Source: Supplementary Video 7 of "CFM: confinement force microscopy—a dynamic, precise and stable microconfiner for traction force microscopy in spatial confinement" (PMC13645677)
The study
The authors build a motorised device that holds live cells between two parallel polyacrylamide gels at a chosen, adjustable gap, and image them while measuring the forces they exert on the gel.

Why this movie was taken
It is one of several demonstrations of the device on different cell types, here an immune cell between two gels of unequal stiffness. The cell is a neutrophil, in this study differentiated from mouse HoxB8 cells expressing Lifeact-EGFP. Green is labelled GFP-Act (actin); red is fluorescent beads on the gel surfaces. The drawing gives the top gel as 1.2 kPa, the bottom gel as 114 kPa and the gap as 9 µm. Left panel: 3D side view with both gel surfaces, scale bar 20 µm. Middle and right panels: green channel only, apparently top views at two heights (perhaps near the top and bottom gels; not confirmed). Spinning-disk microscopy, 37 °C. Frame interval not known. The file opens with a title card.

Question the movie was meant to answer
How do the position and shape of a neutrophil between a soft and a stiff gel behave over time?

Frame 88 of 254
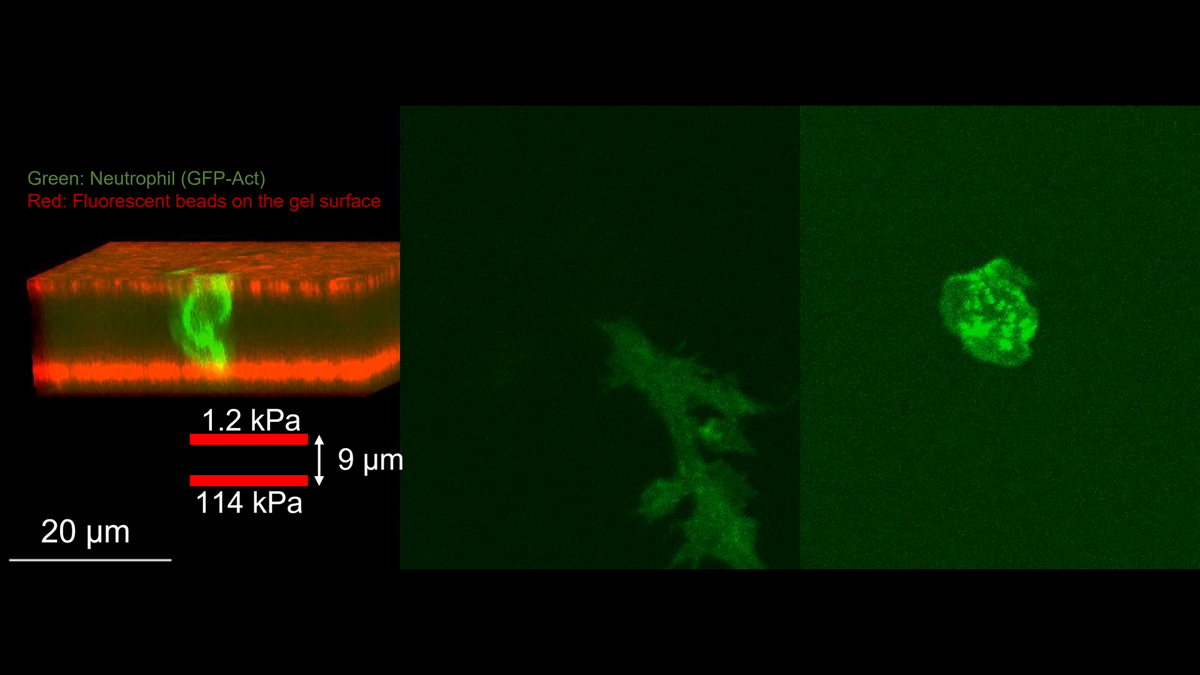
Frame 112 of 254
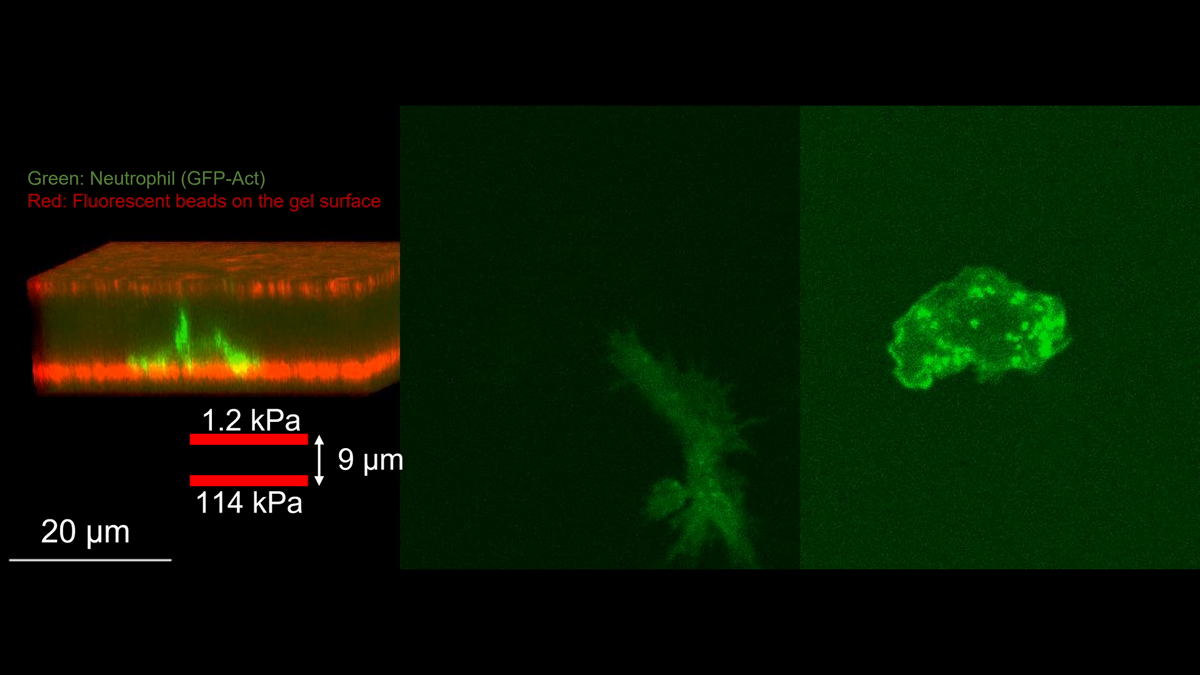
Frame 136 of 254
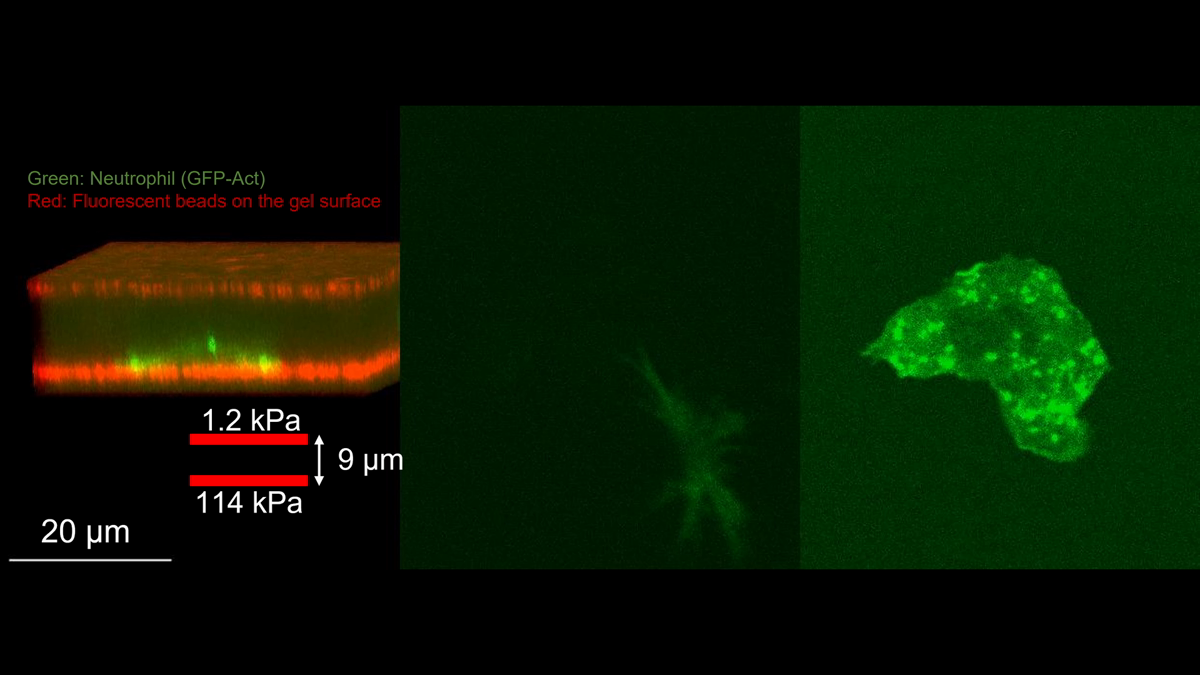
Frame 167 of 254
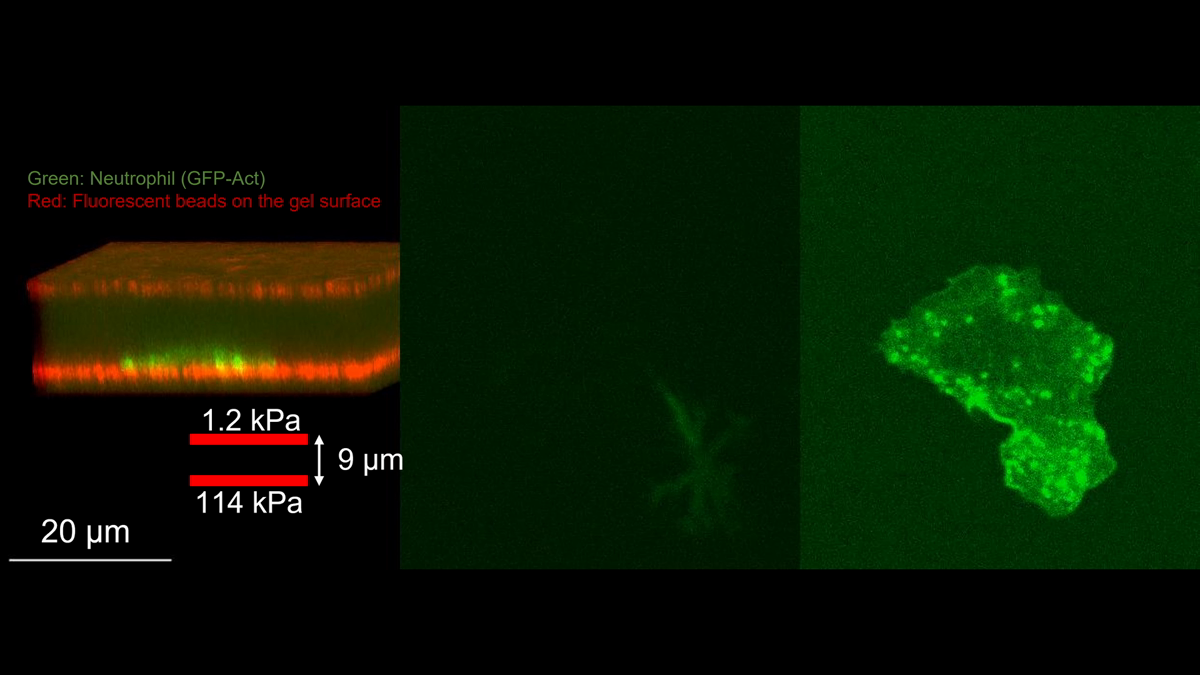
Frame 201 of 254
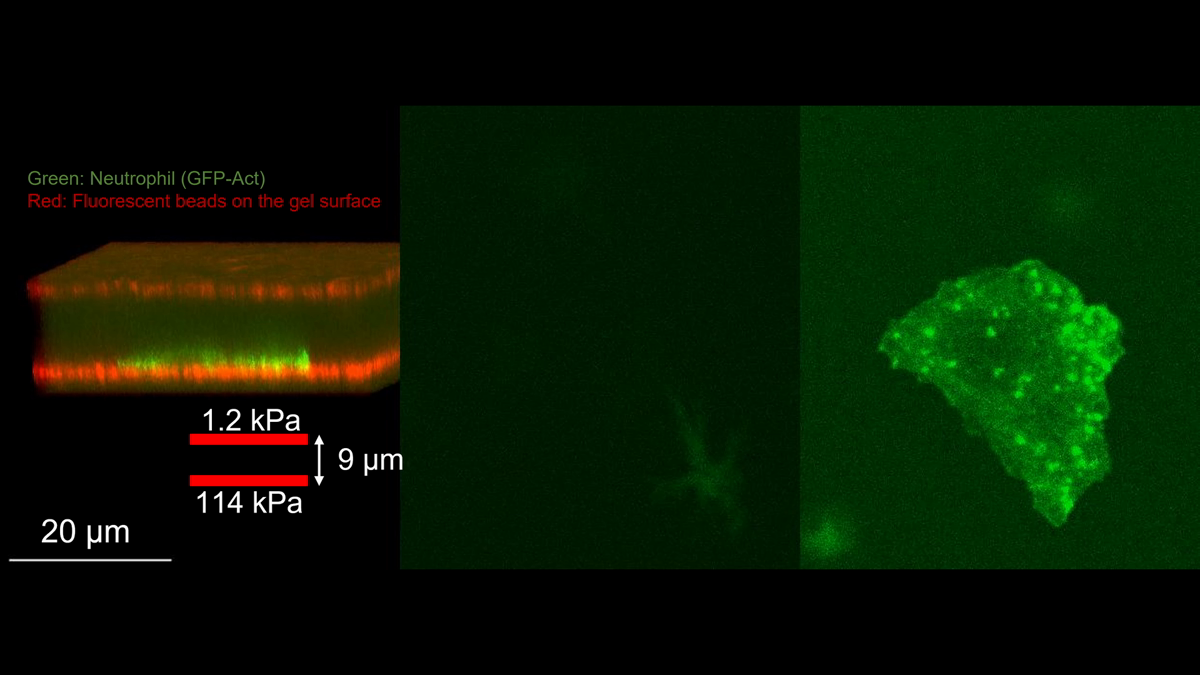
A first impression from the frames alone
The cell fills its stiff-side contact with turning-over actin foci but shows ribs and spikes on the soft side. Frames: soon after the dense landing patch forms it breaks into many bright foci (88), which persist as a population to the end while individual foci turn over. The soft footprint shows spiky lobes with only occasional puncta. The foci continue after the body has flattened well clear of the soft gel, so squeezing between both gels is not needed to maintain them. Knowledge: WASP-dependent actin patches and podosome-like contacts occur in immune cells pressing on or spreading over surfaces. Inference: the foci may be a stiffness-dependent or activation-dependent contact module. Caveat: the two planes differ in brightness and background, and the soft plane is imaged earlier.

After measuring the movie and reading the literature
Flickering actin dots on the stiff-side contact
In one filmed neutrophil (1 of 1), the contact on the stiff gel carried more short-lived actin dots than the spiky contact on the soft gel, but once both contacts were present the difference was often small, and one cell cannot show that stiffness causes it.

This is one cell making one transfer, and the test that would show a cause, matched contacts of equal age and ligand on both stiffnesses, cannot be run here.

What is seen is clear. On the 1.2 kPa gel the neutrophil has a branched footprint edged with spikes and ribs. On the 114 kPa gel it is a smooth-edged sheet with bright round actin dots. The landing patch is a compact blob at frame 81; separate dots are clear by 85-88. Dot density was 1.4 per 10,000 px on the soft side before landing and 7.5-8.4 on the stiff side, with the same sign at six of six settings and a ratio from about two to sixteen. Dimming the stiff image did not remove the dots.

Individual dots are brief. Excess actin at a dot's position fell to 38% after one time point and about 14% after three, while the population lasted to the end. The frame interval is unknown. Dots continue once the body lies on the stiff floor, although a small soft remnant persists.

Several measurements weaken the contrast. When both contacts were present, the stiff side was denser in six of six sampled time points, but only 1.3- to 2.2-fold in the first four; the wide gap came later, as the soft contact shrank. Soft-side density had itself risen after landing. General local contrast overlapped between sides, and strong blur removed 11-61% of stiff dots. Shape differs more cleanly: 8-18 spikes on the soft footprint before landing, 0-1 on the stiff one from frame 92.

The cause is therefore open. Stiffness, age of contact, ligand, gel side and retraction change together. The likeliest reading, inferred and not shown, is an ordinary leukocyte contact structure, WASP-type patches or podosome-like puncta. Neutrophil-like cells carry ventral WASP puncta with or without an overlay, though those are steadier and that paper notes neutrophils are poor podosome makers. Dendritic cells form podosomes similarly on about 1 and 800 kPa PDMS, against stiffness being required. Gaertner 2022, on mechanosensitive actin patches, could not be opened.

None of four other movies resolves each gel from above; Video 4 shows punctate actin and Video 6 bright spots at the stiff side. The paper describes transfer and spreading but not the dots; its durotaxis figure shows only side views and stress, and its authors could not label adhesions or resolve bead motion on 114 kPa.

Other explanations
1. Stiffness itself switches actin locally from ribs to foci (about 12%). For: stiff denser in 6 of 6 sampled overlap time points. Against: only 1.3- to 2.2-fold in the first four of them, and the large gap opens as the soft contact retracts; soft-side density rose after landing; one cell, one order, ligand unknown; dendritic-cell podosomes form on soft substrate.

2. Optical or display difference between planes (about 13%). For: backgrounds differ (about 22 vs 42-44 grey levels); blur of 2.5 px removes 11-61% of stiff foci and local contrast of the two sides overlaps; the spiky shape leaves less interior to score, and easing erosion nearly doubles the soft density at the standard cut (1.44 to 2.72). Against: soft ribs are sharp, dimming has no effect.

3. Age of contact or general activation: part of the best explanation and not separable from it. Foci appear almost at once on the stiff gel (85-88) and keep a near-constant density, against slow maturation; early life of the soft contact was not filmed.

4. Endocytic or vesicle-linked actin, or dorsal microvilli in the optical section (about 10%). Not tested; single Lifeact channel. The vertical streaks in the side view at 101-116 may be actin columns or axial blur.

5. Compression by both gels maintains the foci: disfavoured, since they continue with the body flattened on the stiff gel; but a small soft-side remnant persists, so two-sided contact is not strictly lost.

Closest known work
Nearest opened: PMC8719638 (passages). HL-60 neutrophil-like cells carry WASP puncta on the ventral face, biased to the front, often stationary for about a minute, with or without agarose overlay. Same: neutrophil-type cell, puncta on the contact face, overlay not needed. Differs: WASP label, migrating cells, no soft/stiff pair, longer persistence. Left as new here: Lifeact foci filmed in one HoxB8 neutrophil as it changes gels; no mechanism.

PMC6858452 (opened, passages): dendritic-cell podosomes on about 1 and 800 kPa PDMS; formation similar, organisation differs; actin core FWHM 0.70-0.79 µm. Argues against stiffness being required.

PMC13617278 (abstract from search; opened, my words found nothing): blood progenitors form podosome-like F-actin puncta on fibronectin.

PMC4355629 (abstract only): WASP-dependent actin foci in T-cell contacts.

PMC12307229 (opened, only reference-list matches): abstract describes a central actin pool under compression; cites Gaertner 2022, WASp-triggered mechanosensitive actin patches in immune cells. That paper, PMC8751638, could not be opened, so the nearest rival in print is unread.

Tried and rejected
A brightness artefact was tested by dimming with noise and rejected; clipping was checked and rejected. Blur lowers counts and is not fully excluded, though the soft ribs are sharp. A generic local-contrast measure did not separate the two sides cleanly (soft 0.16-0.25, stiff 0.24-0.28). Turnover by linking detections can exaggerate loss near threshold (median life one time point), so it was repeated without re-detection. Physical size was not fixed: the bar belongs to the 3D panel and automatic side-view extents were unreliable. Lifetime in seconds is not given because the frame interval is unknown. Foci were not counted in other movies because resolution and plane differ.

